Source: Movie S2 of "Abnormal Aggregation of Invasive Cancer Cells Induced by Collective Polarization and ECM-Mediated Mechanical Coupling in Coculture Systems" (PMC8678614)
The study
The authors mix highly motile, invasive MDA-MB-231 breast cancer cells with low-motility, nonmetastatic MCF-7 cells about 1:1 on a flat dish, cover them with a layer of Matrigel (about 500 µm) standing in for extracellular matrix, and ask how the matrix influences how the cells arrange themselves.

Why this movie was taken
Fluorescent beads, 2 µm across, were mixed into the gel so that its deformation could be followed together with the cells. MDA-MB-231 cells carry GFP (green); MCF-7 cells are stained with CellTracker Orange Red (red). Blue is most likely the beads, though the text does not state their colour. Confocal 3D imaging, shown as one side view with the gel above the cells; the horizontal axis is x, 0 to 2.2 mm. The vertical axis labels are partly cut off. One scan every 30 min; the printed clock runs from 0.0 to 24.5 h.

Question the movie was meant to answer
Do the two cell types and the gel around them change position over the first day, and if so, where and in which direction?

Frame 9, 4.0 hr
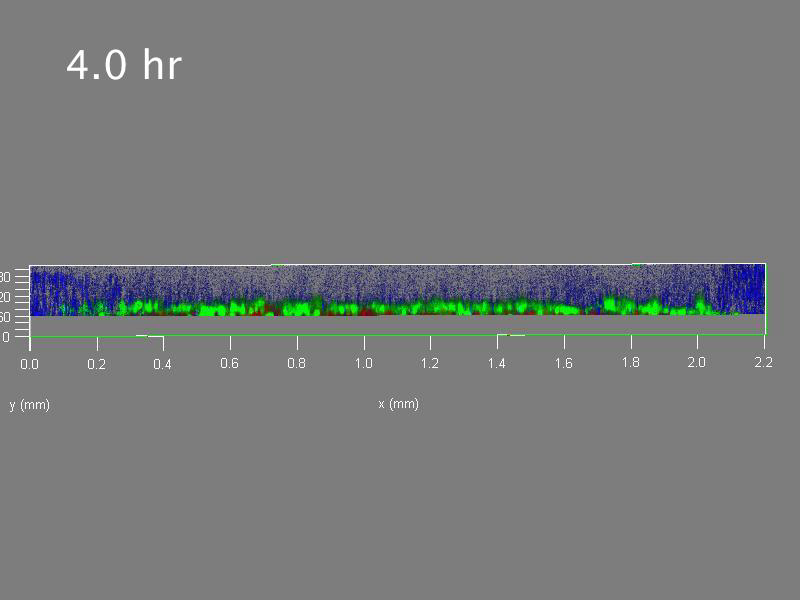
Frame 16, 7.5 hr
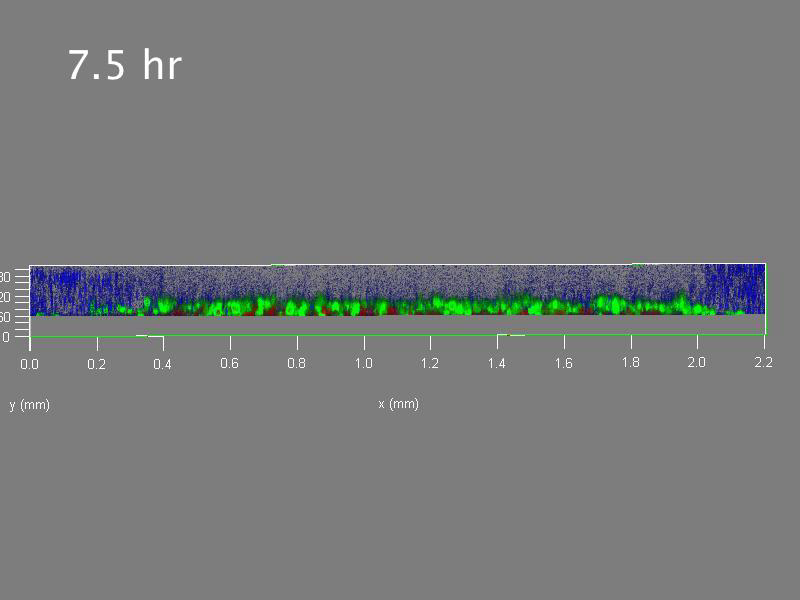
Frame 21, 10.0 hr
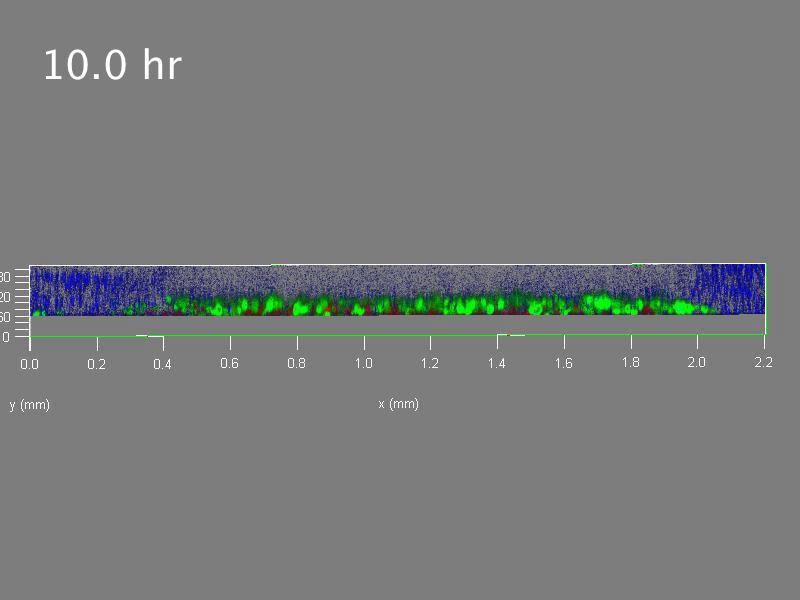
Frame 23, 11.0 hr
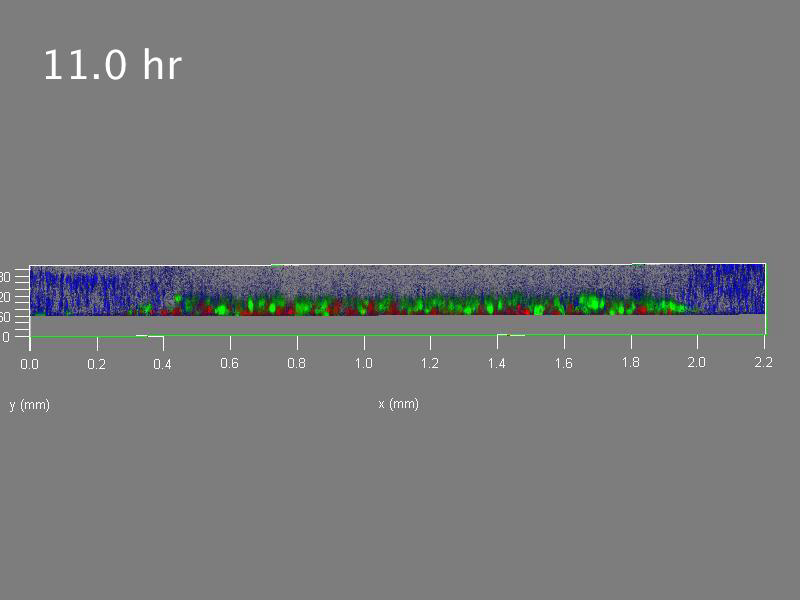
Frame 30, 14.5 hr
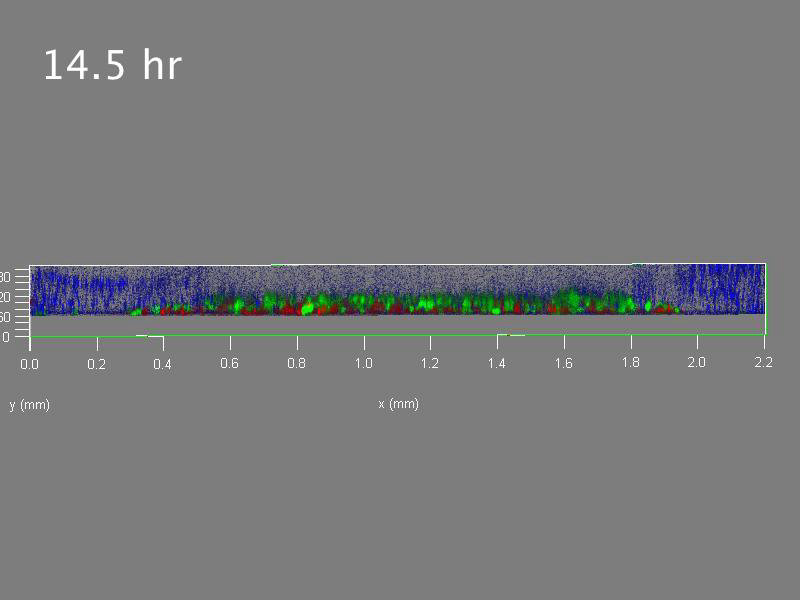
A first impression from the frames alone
Weakly cohesive MDA-MB-231 cells retract as one sheet, in a way that resembles tissue dewetting. Seen: the raised MDA-MB-231 layer shortens from nearly 1.8 mm at 4 h to about 1.0 mm at 24.5 h. Both ends retreat toward a nearly still middle, starting slowly, running fastest at 10-14.5 h and then slowing, and bead streaks beside it move at related speeds. Known: MDA-MB-231 cells have little E-cadherin, so a cohesive sheet retracting from its edges is not their expected behaviour; active dewetting has been described in epithelial sheets that do have cell-cell adhesion. Inference: the shared, deformable gel may supply the missing cohesion, so the cells act as a contractile sheet coupled through matrix, and MCF-7 cells end up separated because they are not mechanically part of it.

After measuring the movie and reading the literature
Cancer cells and overlying gel contract inward together
In one side-view movie, invasive breast cancer cells under a gel draw inward together with the nearby gel, shrinking across the whole layer rather than only at its edges, which the source paper already reports and attributes to cells pulling on each other through the gel.

The tests that would settle cause (integrin or myosin block, cutting the gel, a cell-free bead gel, MDA-MB-231 alone under gel) are not among these movies, and gel motion can be measured in only 1 of 3. What follows is about motion first and cause second.

The observation is sound. The raised MDA-MB-231 layer shortens from 1.81 mm at 4 h to 0.98 mm at 24 h, slowly, then fastest at about 8.5-14 h, then slower. Beads just above the cells give a similar schedule. This matters because green drops and red triples at 10-11 h, a display or acquisition step absent from the bead channel. Synthetic dilations were recovered and static ticks gave zero.

'Two ends retreating to a still middle' is better described as contraction of the whole layer. Green streaks and nearby beads converge on a point near 1.1-1.2 mm, with speed rising with distance from it. Gel beyond the margin also moves in, more slowly than at the peak in 10 of 10 resolved cases. Dewetting in the strict sense, edge-led with a passive interior, is not what the first day shows. S1 has a bright rim later, but its measured speeds still rise with radius at 40-59 h, so I do not claim an edge-led stage. Green sheets narrow in 2 of 2 other movies, while some outer cells move outward in both.

Several results cut against a simple one-body picture. Mid beads contract about twice as fast as green in the fast phase; the bead peak does not follow the margin steadily; upper and lowest beads are too noisy to use. MCF-7 cells are not simply uncoupled: those under the sheet contract too, and outer ones move in before about 10 h, then lag.

Matrix as the missing cohesion remains an inference, likely in its broad form, and it is not new. The paper's central claim is 'collective pulling' through ECM, and it says Matrigel was pulled to the centre in this movie. Its controls report no single aggregate without Matrigel and faster aggregation with cadherin antibodies. Its supplement states that velocity is proportional to distance from the centre and that MCF-7 motion is synchronised; its figures could not be opened.

Outside the source, the nearest opened paper shows an MDCK sheet moving inward after a collagen overlay. A review reports dewetting in MDA-MB-231 given E-cadherin. What is left is bead kinematics from one movie and an analogy, so I score it low.

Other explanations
1) Edge-led dewetting with a rim and passive interior (about 8 % as main process in the first day). For: sharp edge; a bright rim in S1 from about 15 h; in S1 at 16-27 h median interior motion is 0 and only 584-714 µm moves (-2.0 to -2.6 µm/h), but that is below the 3.2 µm/h pixel step of the method, so it cannot decide. Against: in S2 interior streaks converge with near-linear speed, and no rim is seen; in S1 at 40-59 h speed again rises with radius out to about 454 µm, close to the sheet edge.
2) Cell-free gel shrinkage carrying cells (about 5 %). For: shared motion, beads faster than green. Against: bead speed falls toward both field edges, 10 of 10. Not excluded, as no cell-free gel was filmed.
3) Cell-cell cohesion (about 4 %). For: N-cadherin 3.5 times that of MCF-7. Against: antibodies speed aggregation.
4) Drift, rendering, bleaching (about 2 %). Against: opposite motion on the two sides, static ticks, no step in blue.
5) MCF-7 not mechanically part of it (first reader's sub-claim): only partly supported. For: outer red at 0.3-0.5 mm nearly stops after 11.5 h (3-13 µm/h at 0.32-0.50 mm at 11.5-15 h against 26-28 for mid beads; 1-5 at 15-19 h). Against: red streaks there move in before about 10 h, and red under the sheet contracts at 0.25-2.5 %/h, inside or near the green range in most windows, though not at 18.5 h (lower) or 20.5 and 22.5 h (higher). Projection and bleed-through may contribute.
The remainder is unassigned.

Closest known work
PMC8678614 (source, opened): same phenomenon and mechanism; lacks bead kinematics and the dewetting analogy. This is the nearest paper.
PMC4149355 (opened in passages), nearest outside it: collagen overlay makes an MDCK sheet fold from its periphery and move inward; beads move about 10.5 µm in 12 h; integrin-β1 inhibition slows it. Differs: cohesive epithelium, folding edge, much smaller gel motion.
PMC11378474 (review, opened in passages): says Pérez-González et al. saw wetting, then active dewetting with a rim, in MDA-MB-231 monolayers carrying inducible E-cadherin. Same line; differs in induced E-cadherin and no gel cover. The original could not be opened (a guessed PMC id failed), so this is second-hand.
PMC6590889 (opened in passages): MDA-MB-231 aggregate and coalesce in Matrigel; no disc-wide contraction in the passages read.
PMC7192581 (opened in passages): tumour spheroids contract collagen; spheroid geometry, different gel.
PMC11599270 (listing only) cites Palmquist 2022 on reciprocal cell-ECM dynamics; a lead, not read.
Left as new: bead contraction rate and schedule in one movie, and the dewetting analogy.

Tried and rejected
Bead-speed peak travelling with the sheet margin: dropped, as resolved peaks do not move steadily. Second, edge-weighted stage in S1: dropped, as speed at 40-59 h still rises with radius to near the edge, and 16-27 h is below the method's pixel step. Single-threshold diameters in S1 at early times: rejected, since patchy cells give false growth from 605 or 1136 µm. Green brightness as cell number: rejected (step and fading). Start-to-end track fit and first tick control: not used. Whole-field linear fits after 11 h: replaced by the central affine fit. Upper and lowest bead bands: too noisy. The last margin window failed for lack of data. Searches for gel-covered sheet contraction or dewetting in E-cadherin-poor cells found nothing closer, in the open collection only.

